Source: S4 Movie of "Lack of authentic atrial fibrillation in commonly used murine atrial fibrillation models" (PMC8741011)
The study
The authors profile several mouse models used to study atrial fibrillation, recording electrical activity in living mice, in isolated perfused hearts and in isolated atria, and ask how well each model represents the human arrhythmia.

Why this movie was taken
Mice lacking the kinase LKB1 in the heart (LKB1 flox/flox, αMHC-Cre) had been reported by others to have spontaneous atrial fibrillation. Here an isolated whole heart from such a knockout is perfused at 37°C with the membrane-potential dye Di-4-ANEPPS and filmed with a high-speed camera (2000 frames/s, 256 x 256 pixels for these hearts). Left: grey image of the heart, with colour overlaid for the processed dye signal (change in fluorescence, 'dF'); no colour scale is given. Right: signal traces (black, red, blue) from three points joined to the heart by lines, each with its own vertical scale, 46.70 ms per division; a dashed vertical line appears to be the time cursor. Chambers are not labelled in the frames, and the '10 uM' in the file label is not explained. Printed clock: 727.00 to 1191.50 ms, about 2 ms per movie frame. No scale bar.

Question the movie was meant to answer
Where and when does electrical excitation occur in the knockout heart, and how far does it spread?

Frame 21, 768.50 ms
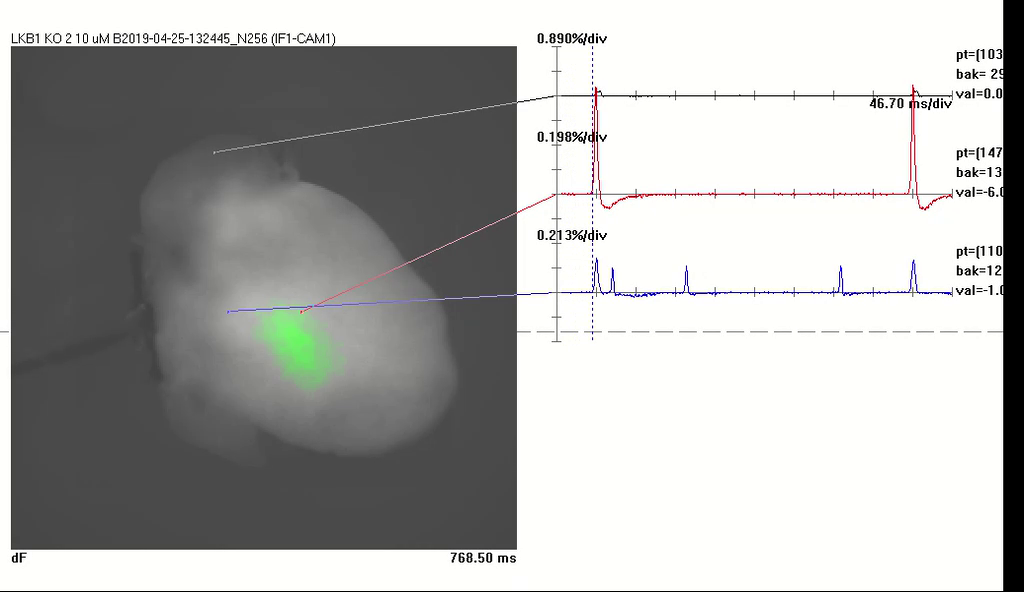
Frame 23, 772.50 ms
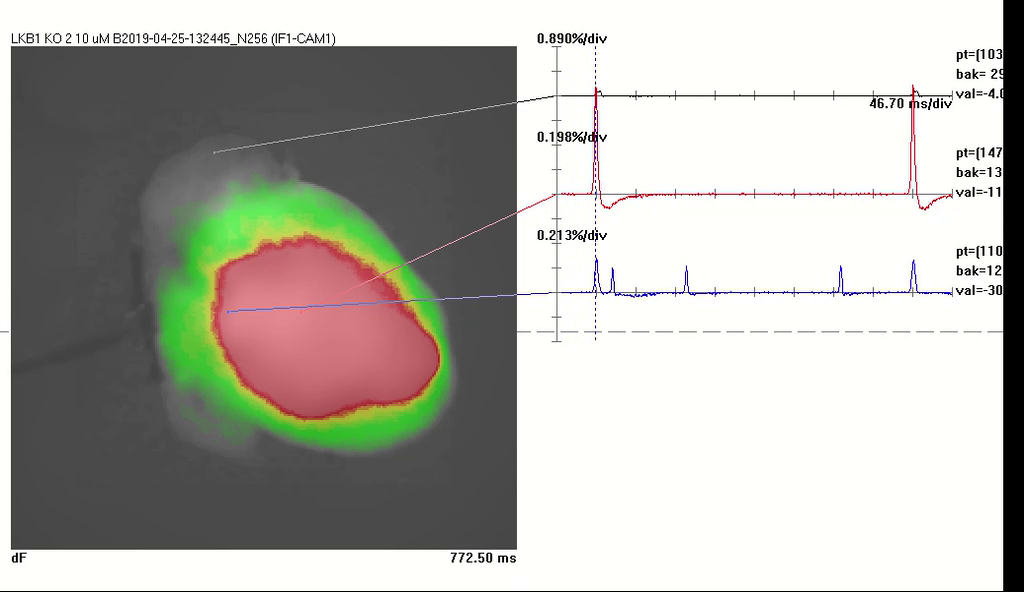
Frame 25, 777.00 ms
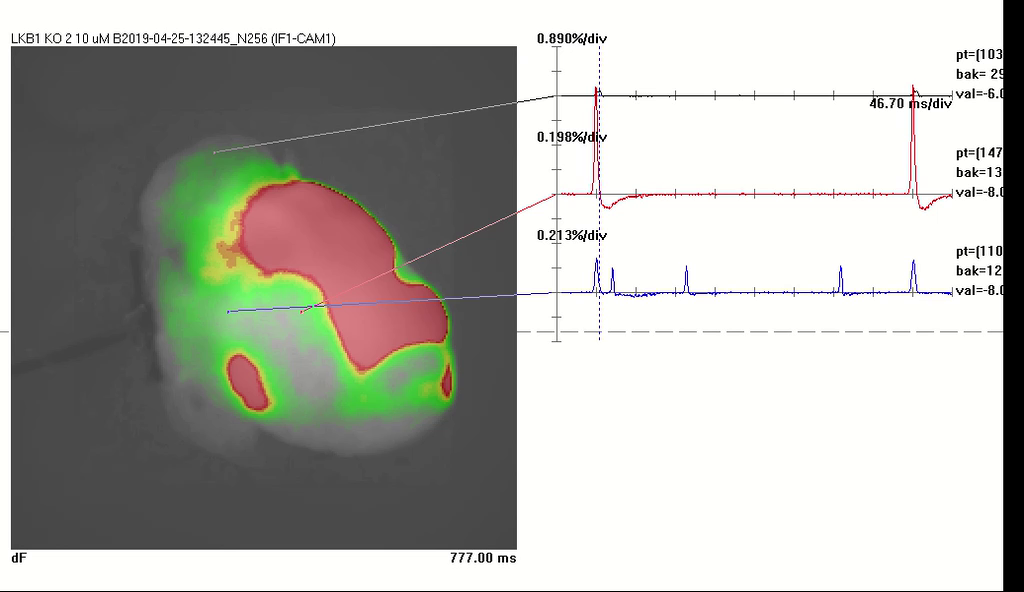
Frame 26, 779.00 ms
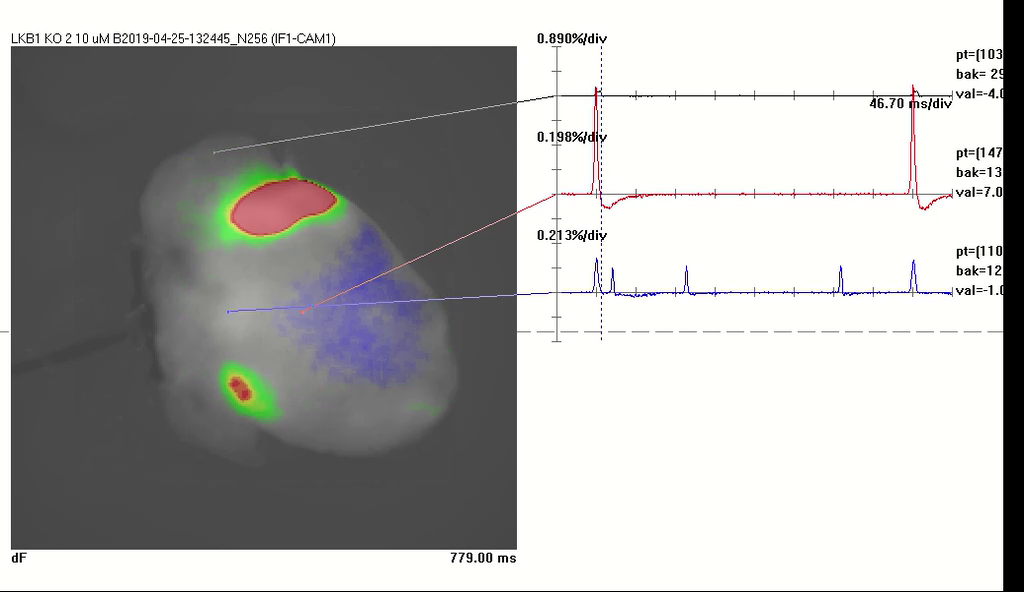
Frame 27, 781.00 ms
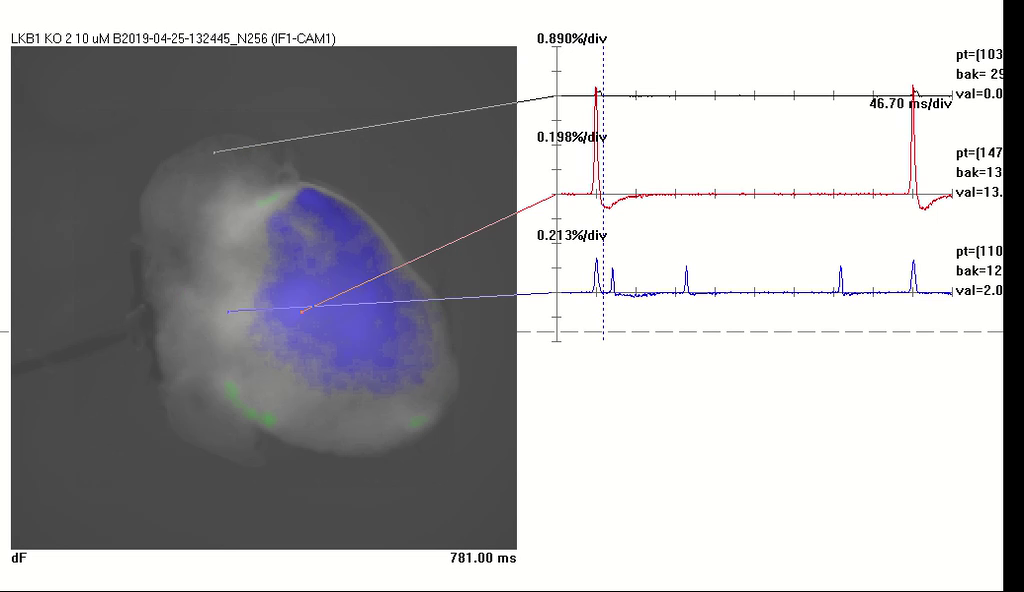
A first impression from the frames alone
Focus and ventricle run on unrelated clocks, suggesting AV dissociation with a ventricular escape rhythm. Seen: the first ventricular beat (768.5 ms) comes about 23 ms before a focal firing. The second (1143.5 ms) comes about 83 ms after one. The firings near 879 and 791.5 ms are followed by no ventricular beat within a normal AV delay. Both ventricular beats have the same multi-point activation pattern, about 375 ms apart. Inference: if the focus is atrial, conduction through the AV node is blocked and a junctional or proximal His-Purkinje escape drives the ventricle. An irregular ventricle caused by block plus escape is a different disease from atrial fibrillation, although a surface ECG could confuse them.

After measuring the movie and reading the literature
Silent-atrium mouse heart: block seen, independence unproven
In this knockout mouse heart a tiny spot near the atrial septum and the ventricles fire at changing intervals, which the paper already reports as an escape rhythm; yet in two movies apparently of one heart, all four ventricular beats that can be judged follow a spot firing by 86 to 138 ms, so too few beats are shown to prove or exclude two separate clocks.

The decisive tests, a His signal, atrial pacing and phase over many beats, cannot be run on these files. What follows is a timing argument from six ventricular beats in two movies apparently of one heart.

The knockout heart has silent atria apart from one small spot at the base, and slow ventricles. The first reader noticed that spot and ventricle keep no fixed interval and inferred AV dissociation with escape.

The observation holds. Overlay and trace agree on two ventricular beats 375 ms apart and three focal firings, 20 and 107 ms after the first beat and 86 ms before the second. The firings stand hundreds of times above quiet-frame noise, and the two ventricular beats overlap by 93-96% at full spread.

The inference is only partly supported. The record begins 46 ms before the first ventricular beat, so an earlier firing could be missed. The firing at 20 ms meets tissue that should be refractory. One firing, at 107 ms, clearly fails. That shows block of one impulse, not independence. Similar ventricular spread does not help, because conducted and junctional beats share one entry.

The companion movie alternates one to one, the ventricle following the focus by 111, 112 and 138 ms; an early firing is followed by an early, more delayed ventricular beat. Over both movies, 4 of 4 judgeable ventricular beats follow a firing by 86-138 ms. This leaves room for slow conduction. Evidence against conduction is equally plain: 2 of 6 firings were not followed; only three distinct rest-delay points exist; rest and delay trade off by arithmetic; and the 2-6% chance figure from my rough simulation is too low, as the statistic was chosen afterwards and ignores the one-to-one order. In Fig 4F, another animal, the first ventricular intervals stay at 157-164 ms while atrial intervals vary from 164 to 210 ms, as an independent clock would do (by-eye reading). Later in that strip a pause follows an early atrial signal, which hints at interaction, and later delays of about 140 ms would fit either view.

The source paper already states the finding. It reports no discernible relation between atrial signals and ventricular beats, calls the ECG an escape rhythm superficially like AF, and plots this recording in Fig 5B. Human atrial standstill mistaken for AF with junctional rhythm is also in print.

I put true dissociation with escape at about 50% and some conduction with block in this heart at 35%. The mechanism is untested. What is left as new is a caution: the companion movie shown for 'independent' firing is in one-to-one order. The long raw recordings could settle it.

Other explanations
1. Some beats are conducted from the focus through a slow, intermittently blocked AV node (first- plus second-degree block); about 35%. For: 4 of 4 above; early V4; across S4+S5 shorter rest goes with longer delay (V-A 66, 116, 124, 289; A-V 138, 112, 111, 86 ms). Against: the 116/124 pair differs by 1 ms, below resolution, so only three distinct points; rest and delay partly trade off by arithmetic; A2 failed; Fig 4F sums are constant. An independent-ventricle simulation matched S5 in 2-6% of runs, but the statistic was chosen after seeing the data and was not conditioned on 1:1 ordering, so the true chance is higher.
2. Isorhythmic dissociation: similar rates give a false 1:1 in S5. Counted within the 50%.
3. Ventricle drives the focus backwards; about 5%. For: V-A 107-124 ms in 4 firings. Against: 20, 66 and 289 ms in the others.
4. Focus is junctional tissue, not SAN; about 7%. S4 alone cannot tell; the paper places it in RA near the septum and S7 shows a SAN-area focus.
5. Artefact; under 3%. A check. Blue after-signal and late rim flashes are probably motion or filtering (inference).

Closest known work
Nearest: PMC8741011 (source; opened): same finding, same conclusion, same recording. Left over: only the interval measurements and the 1:1 order in S5.
PMC12144944 (opened, passages): human atrial standstill first diagnosed as AF, junctional rhythm, no atrial capture. Same confusion on ECG; no surviving focus or optical mapping.
PMC13571346 (opened, passages): partial atrial standstill with complete AV block in a patient; remaining activity is re-entrant tachycardia instead.
PMC9089788 (opened, passages): atrial AMPK deletion giving AF with conduction changes; no standstill or escape in passages seen.
PMC12539495, PMC12734390 (not opened; abstracts only): atrial cardiomyopathy with standstill and junctional rhythm.
PMC4392447 (id from memory, meant as the original LKB1 AF paper): not in the open collection, so whether AV block was described there is unknown.

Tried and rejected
Artefact: rejected for the focus. Retrograde driving as sole cause: V-A 20-289 ms. Hidden firing about midway between A2 and A3 (182 ms is about 2 x 91): no sub-threshold signal at the focus in frames 81-155, while the same measure finds visible firings; a block before the surface cannot be excluded. Intrinsic focal irregularity: S7 has three firings about 137 ms apart, too few and another preparation. Similar ventricular pattern as proof of escape: rejected, since conducted and junctional beats share His-Purkinje entry (established knowledge). My first weighting, which put conduction ahead of dissociation, was withdrawn: the constant V-A plus A-V sums in Fig 4F count against it.

